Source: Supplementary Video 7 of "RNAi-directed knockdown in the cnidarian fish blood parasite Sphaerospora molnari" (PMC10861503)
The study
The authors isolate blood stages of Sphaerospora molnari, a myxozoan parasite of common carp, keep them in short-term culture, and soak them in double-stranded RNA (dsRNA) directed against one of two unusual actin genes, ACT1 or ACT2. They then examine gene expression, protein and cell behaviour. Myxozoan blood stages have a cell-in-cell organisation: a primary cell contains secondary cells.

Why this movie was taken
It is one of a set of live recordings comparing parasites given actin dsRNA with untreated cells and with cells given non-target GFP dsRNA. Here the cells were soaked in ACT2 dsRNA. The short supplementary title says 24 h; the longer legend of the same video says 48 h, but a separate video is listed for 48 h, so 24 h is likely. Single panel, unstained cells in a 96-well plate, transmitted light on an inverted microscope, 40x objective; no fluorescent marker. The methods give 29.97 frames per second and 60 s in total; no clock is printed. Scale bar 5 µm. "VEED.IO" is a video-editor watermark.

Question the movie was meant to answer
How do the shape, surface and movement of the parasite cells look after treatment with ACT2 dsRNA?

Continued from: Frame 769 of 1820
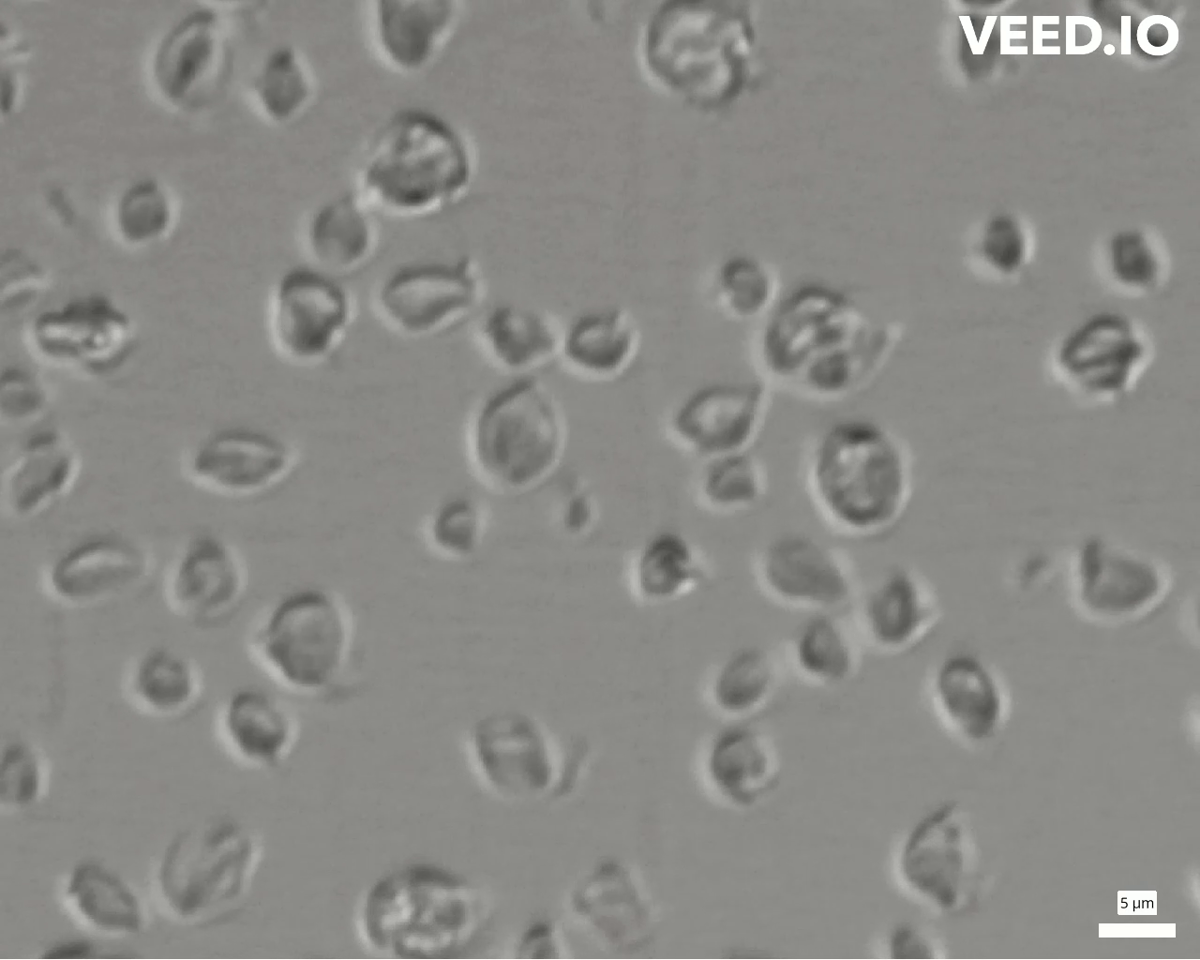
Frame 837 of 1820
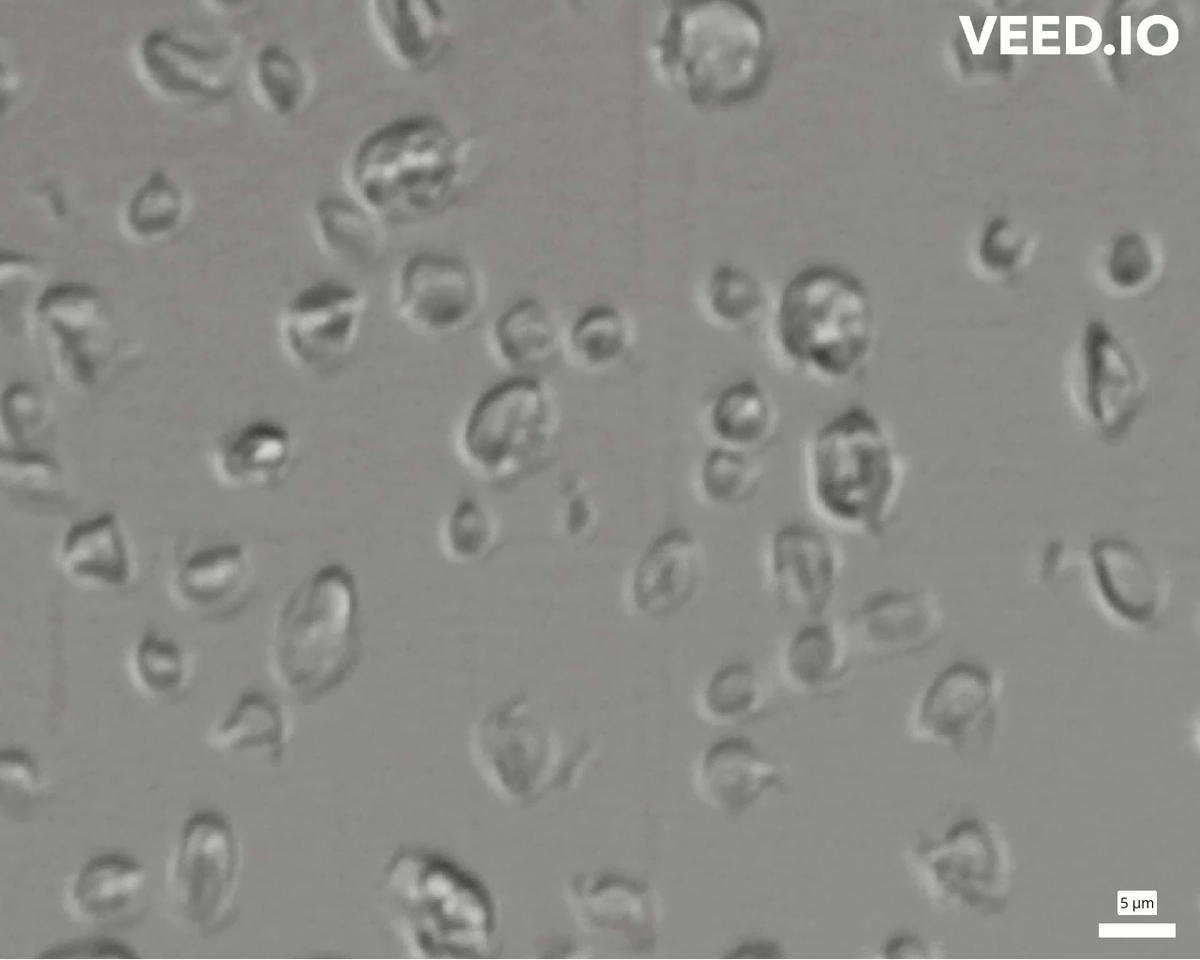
The parasites now show a whole cell turning together with one surface fold. On the upper refractile cell, a projection starts at the right edge, draws into a long point at the lower right, passes under the body and reaches the lower left in just over 1 s. Its inner bodies turn in the same sense, by roughly 100–125°, so much of this movement is probably the whole cell rotating with its fold, with less of it a fold running around a still body. That fits earlier work, in which folds give the impulse that tumbles the cell (PMC5159882), though refocusing in this interval makes the inner turn approximate. The projection then thins into a faint membrane skirt, and the cell ends nearly round.

At the far right, the cell beside the small fragment goes from a smooth oval to a narrow curved band, then a hooked triangle, and reopens; rolling could narrow it, but the hook suggests bending. The leaf-like cell I called inactive compacts within about 0.8 s, so it was only pausing. After ACT2 dsRNA, these cells can still raise a large fold and rotate, perhaps using remaining ACT2 or another actin.

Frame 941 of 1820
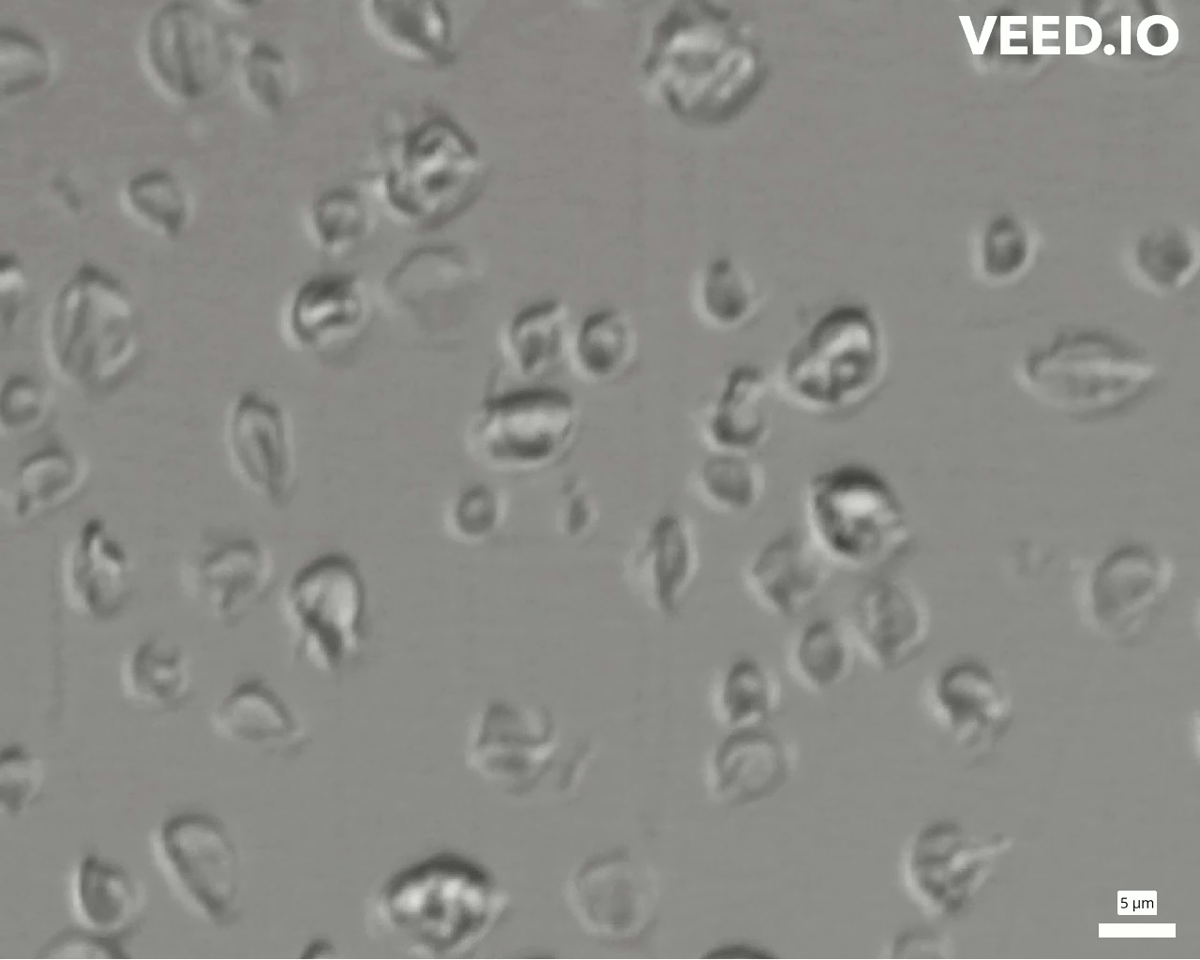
The parasites can raise projections at several points on the surface at once, and one now reverses the direction in which its folds shift. Left of centre, a large smooth oval cell becomes star-shaped within about 0.6 s, turns wedge-like, rounds up, and ends mushroom-shaped with a tail. Points facing different ways are hard to get by rolling a fixed shape, so the cortex is probably being pushed out locally, perhaps by actin filaments.

On the lower refractile cell, a point at the upper right gives way to fine hairs on top and an arch at the upper left within about 1 s. A peak on top then leans back to the right, and over the next 1.5 s the ragged edge moves to the right and lower right. Its folds therefore have no fixed sense of travel, as expected if new ones keep forming at different sites. The far-right spindle rocks between steep and oblique about once a second, briefly raising a spike, then swings nearly sideways in about 0.6 s while opening into an oval, so it reorients and reshapes together. Multiple projections thus persist after ACT2 dsRNA; whether their number or form is abnormal needs the controls.

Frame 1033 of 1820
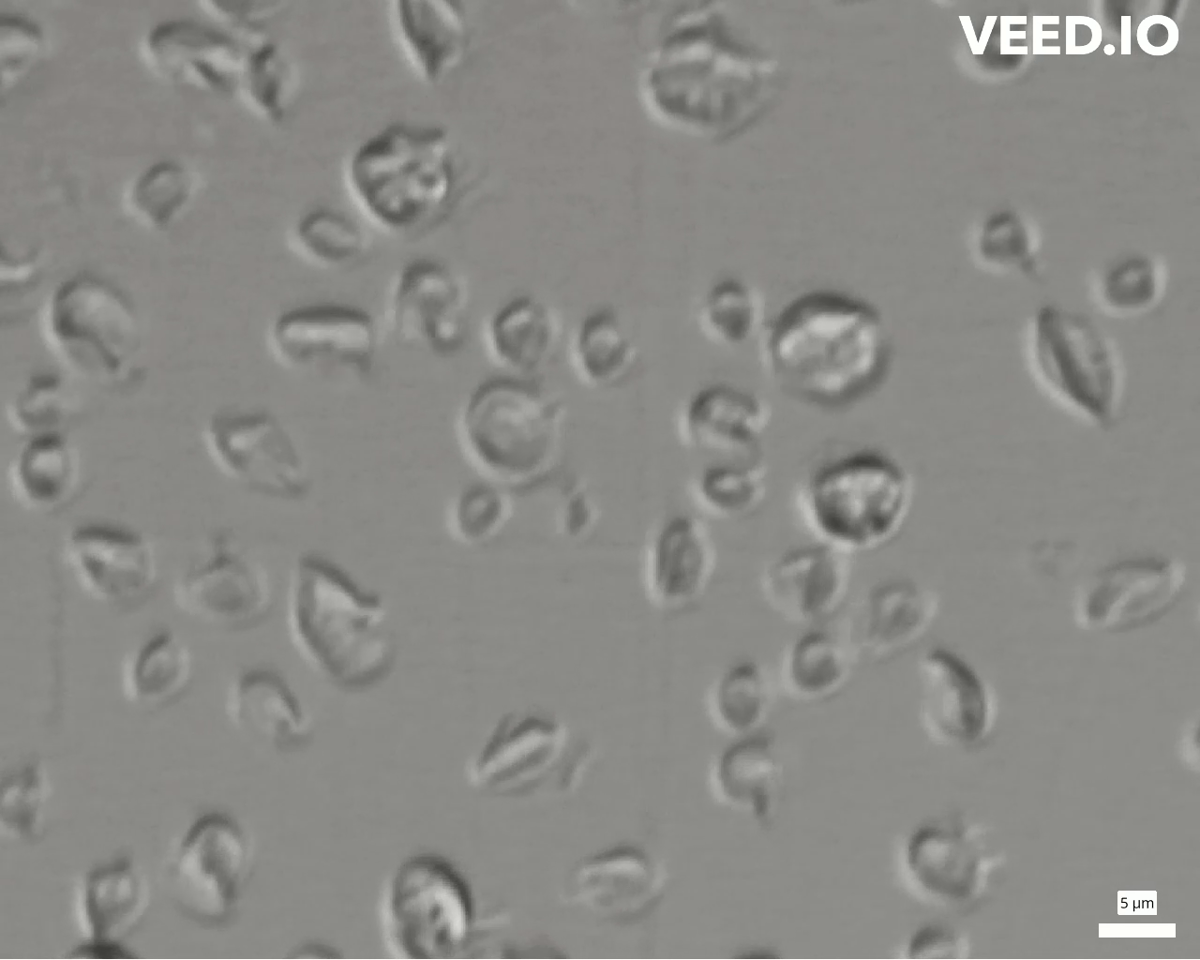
The parasites keep cycling between shapes over these 3 s, and some now revisit earlier forms. The far-right cell beside the faint fragment goes from oval to a comma with a narrow neck, then a pointed triangle, then a curved band within about 1 s. This resembles its earlier hooked sequence, so its cortex may be repeating a bending cycle; the neck is hard to get by rolling alone. The central cell passes from horned to upright oval to mushroom-shaped, then stays nearly round for about a second, probably a pause between projections.

The far-right spindle swings from near-horizontal to steeply tilted over about 2 s with its ends still pointed, supporting whole-cell turning. A small cell above it creeps roughly 3 µm while its neighbour stays put, so shape change may occasionally yield slight travel, though local flow could contribute. Fine hair-like projections still appear on the lower cells, so ACT2 dsRNA has not eliminated them.

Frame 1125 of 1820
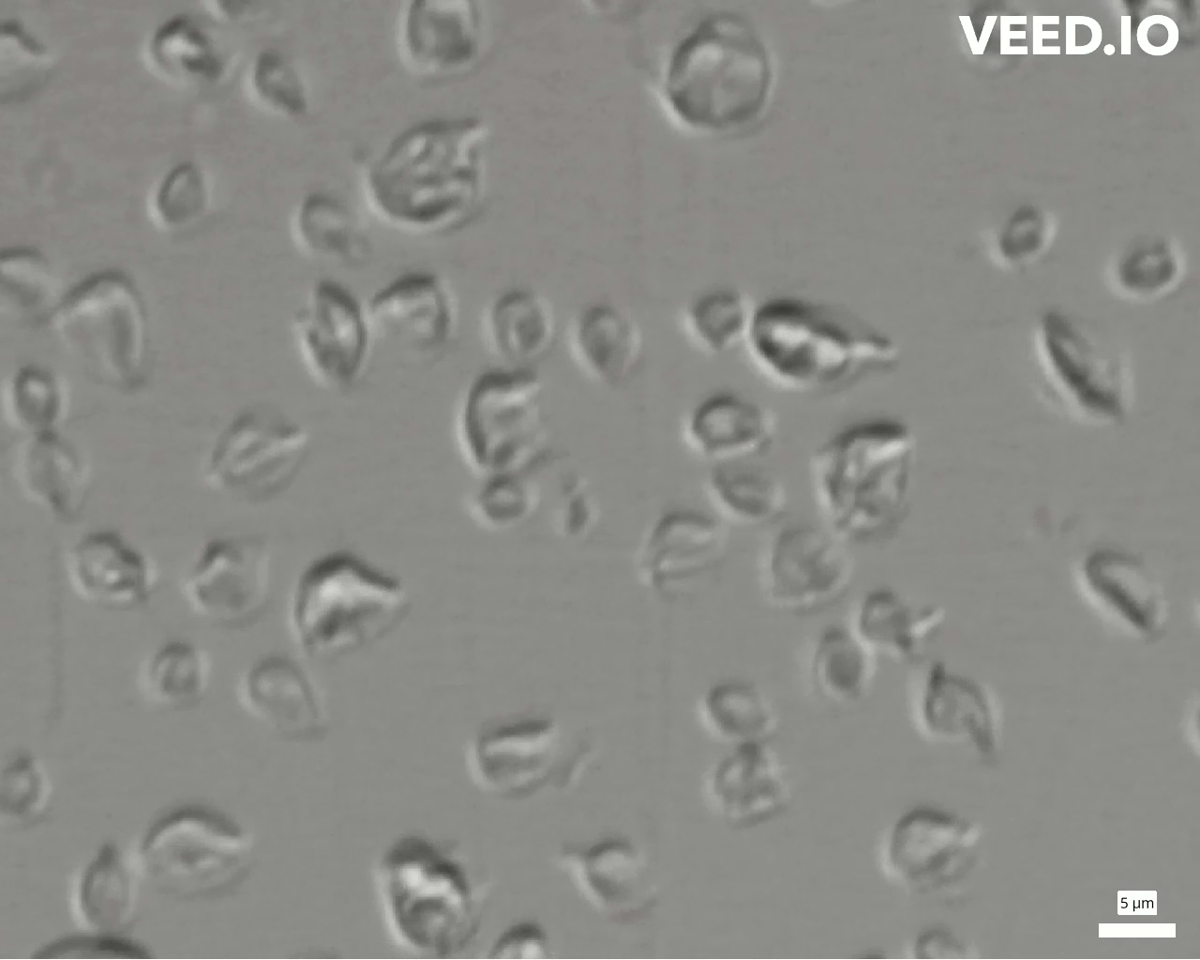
The parasites can narrow their whole body, not just its margin. The upper refractile cell stays broad for about 2.5 s while its inner bodies rearrange, then within about 0.5 s becomes a teardrop with a thin tail, its contents crowded into a bright row. Edge-on rolling of a flattened cell may contribute to the narrowing, but the tail is probably drawn out by the cortex, with secondary cells perhaps squeezed along inside. Its lower neighbour briefly raises bristles on top, then becomes taller and flat-topped.

The central cell goes from smooth to ragged within about 0.5 s, supporting my reading of its quiet second as a pause. A small cell beneath the refractile pair ends with a forked projection. The far-right spindle rocks between steep and shallow tilts at least twice, keeping its pointed ends, so its turning reverses rather than running one way. ACT2 dsRNA still leaves fast deformation and fine projections intact enough to see, though subtler defects could remain.

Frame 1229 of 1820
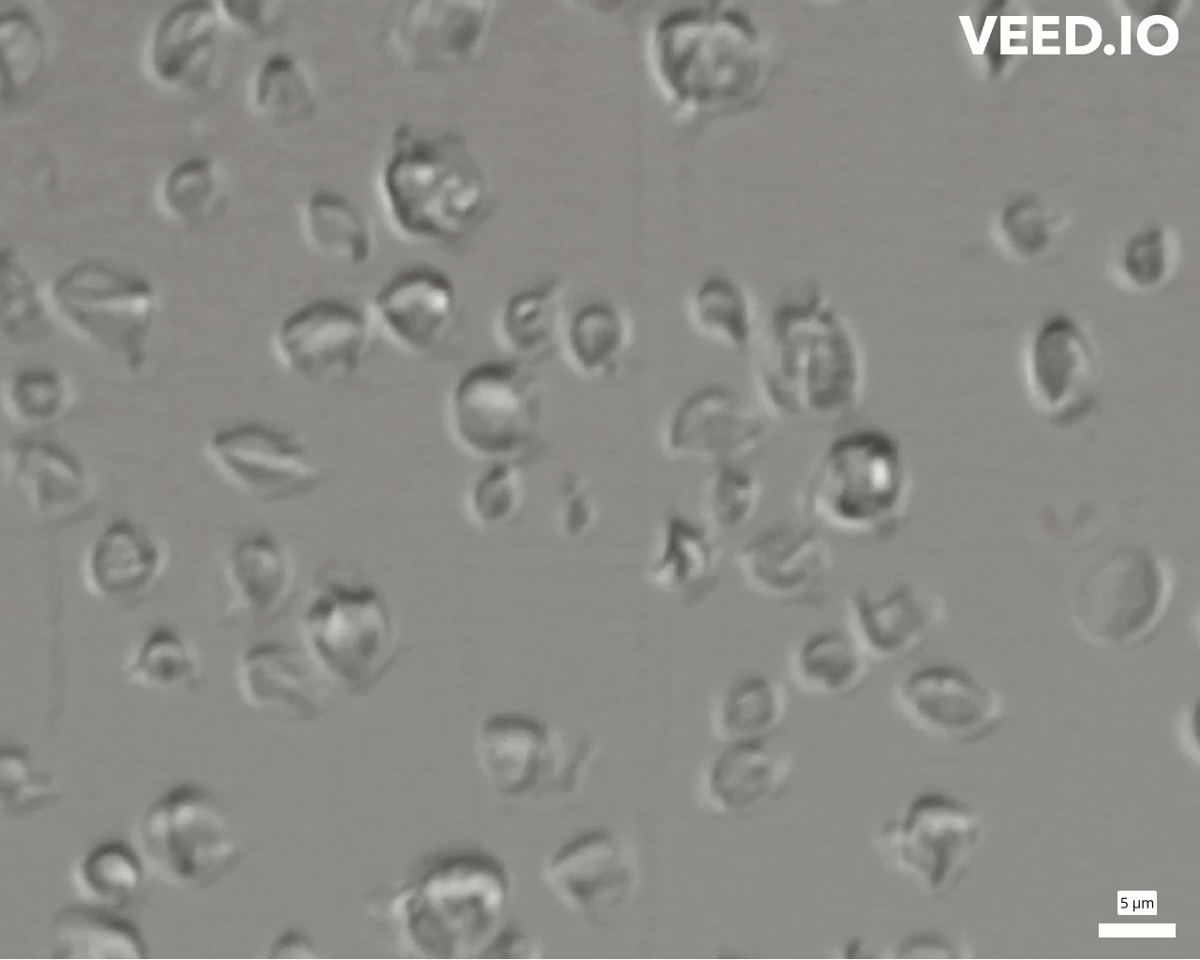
The parasites switch between compact, spiked and spread forms within about 0.6 s, and the upper refractile cell shows that whole-body narrowing is reversible. Its teardrop broadens by the next sampled moment, revealing several rounded inner bodies, probably secondary cells. It stays broad for over a second, compacts, turns angular, then ends oblong with bristles on top. The inner bodies reappear after each narrowing, so they were probably crowded or overlapped, not lost.

The far-right cell beside the faint fragment again passes from band to hook to oval. It later hooks once more, then opens into a pale, smooth disc about 6 µm across. This supports a thin, flexible body that bends and unfolds, though defocus may add to the paleness. The spindle above it shortens into a ridged oval, so it too reshapes, beyond simply turning.

A small cell left of the refractile pair goes from round to jagged in about 0.6 s. ACT2 dsRNA has not stopped rapid projection in small or large cells.

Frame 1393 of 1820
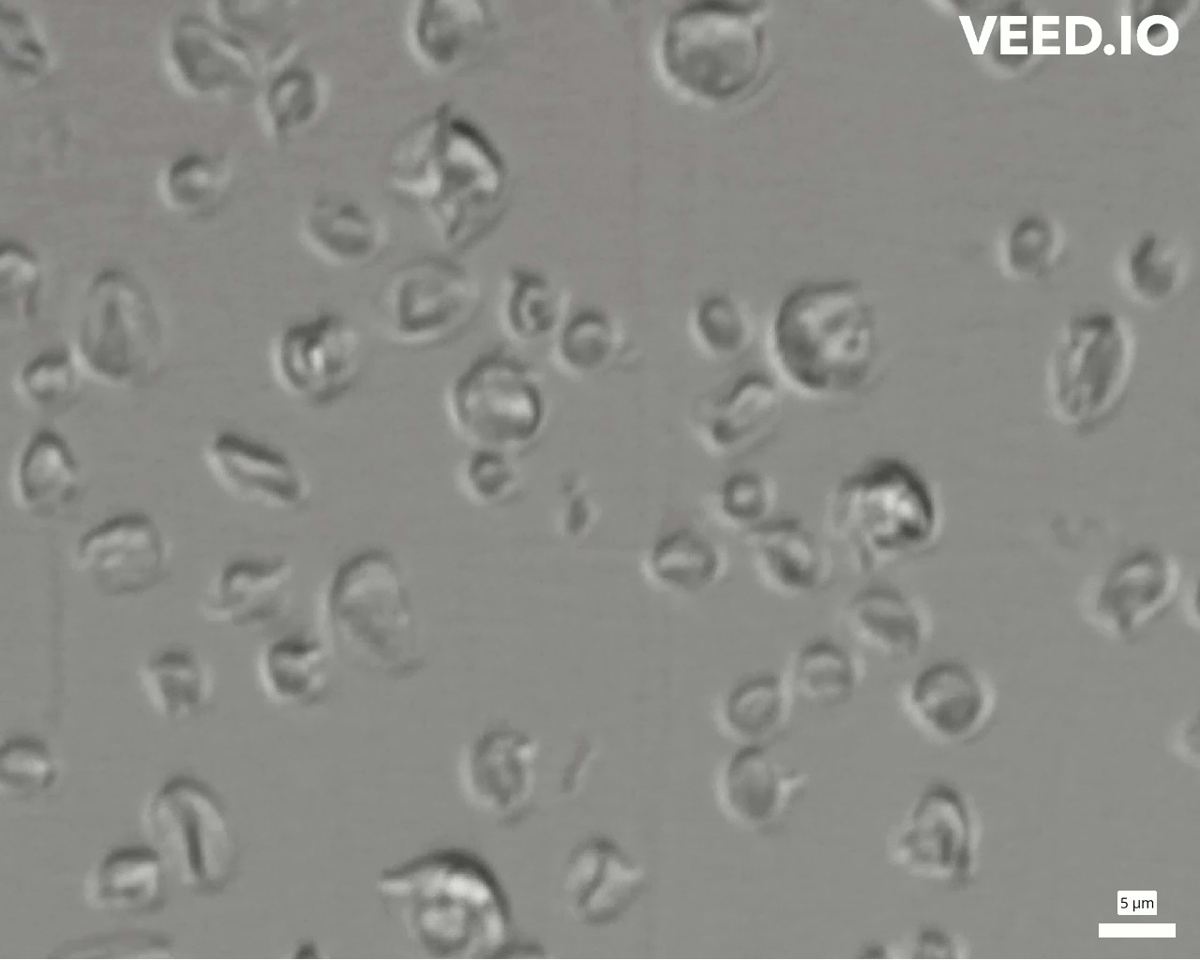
The parasites keep folding and unfolding, and the upper refractile cell repeats its narrowing cycle. It flattens sideways with its contents crowded into a bright row, reopens within about 0.9 s to show several rounded bodies, narrows to a point below, then rounds up again. Secondary cells are probably being repeatedly rearranged inside a deformable primary cell, though rolling may contribute.

The pale disc at the far right folds within about 0.9 s and ends hooked, so its spread form was transient and not lasting swelling. The slender leaf-like cell contracts into a compact body and lengthens again in under 2 s. Near the top, a large rounded cell raises several pointed folds in the last 0.9 s, probably by local cortical force.

The touching pair left of centre now has a clear gap, further supporting contact rather than fusion or division. Most cells still travel little. Shape recovery, like projection, thus persists after ACT2 dsRNA; any weakening would need the controls to detect.

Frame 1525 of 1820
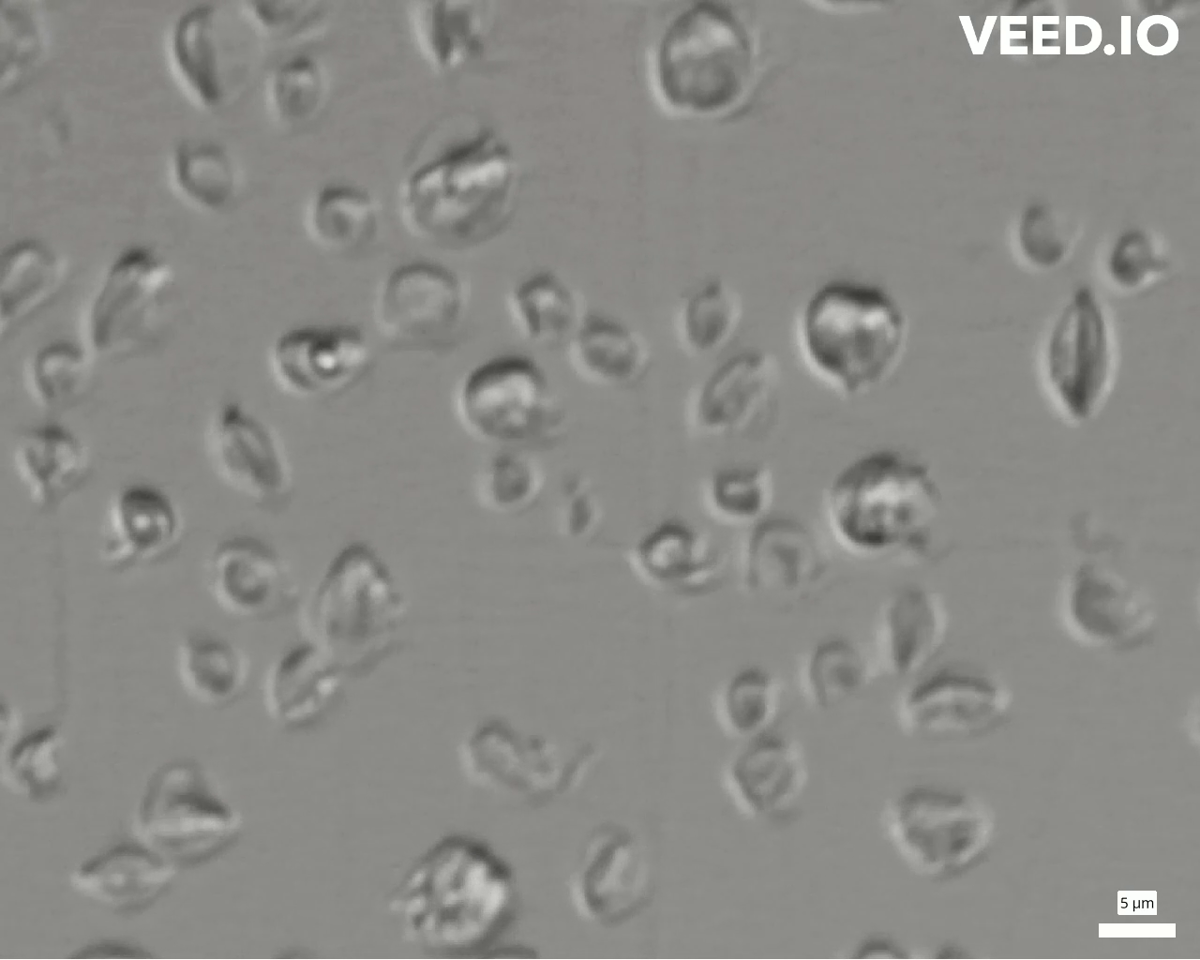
The parasites are still bending, projecting and recovering over these 4.4 s, and the lower refractile cell raises a rapid series of folds around its rim. A hooked projection at its upper right is followed within about 0.3 s by a broad membrane skirt over the top, then by a flap on the right. A tail then appears at the lower right and reaches the underside, all within about 2.3 s. Skirt and flap briefly overlap, so this is more likely several short-lived folds than one fold travelling, which fits fold lifetimes of 0.5–1 s reported for this species (PMC5159882).

The far-right spindle puts out a tuft on one side, shortens into a compact, bristled body, then is a sharp spindle again within about 0.7 s. An end-on view could explain the shortening, but the bristles suggest cortical activity too. Near the left edge, a cell goes from a domed, umbrella-like form to an upright slab, arches into a horseshoe and straightens, which favours bending, though a curved sheet turning on edge may contribute.

The far-right cell beside the fragment unfolds into a pale disc twice, so spreading is a recurring phase of its cycle. ACT2 dsRNA still leaves these movements running, without showing whether they are normal.

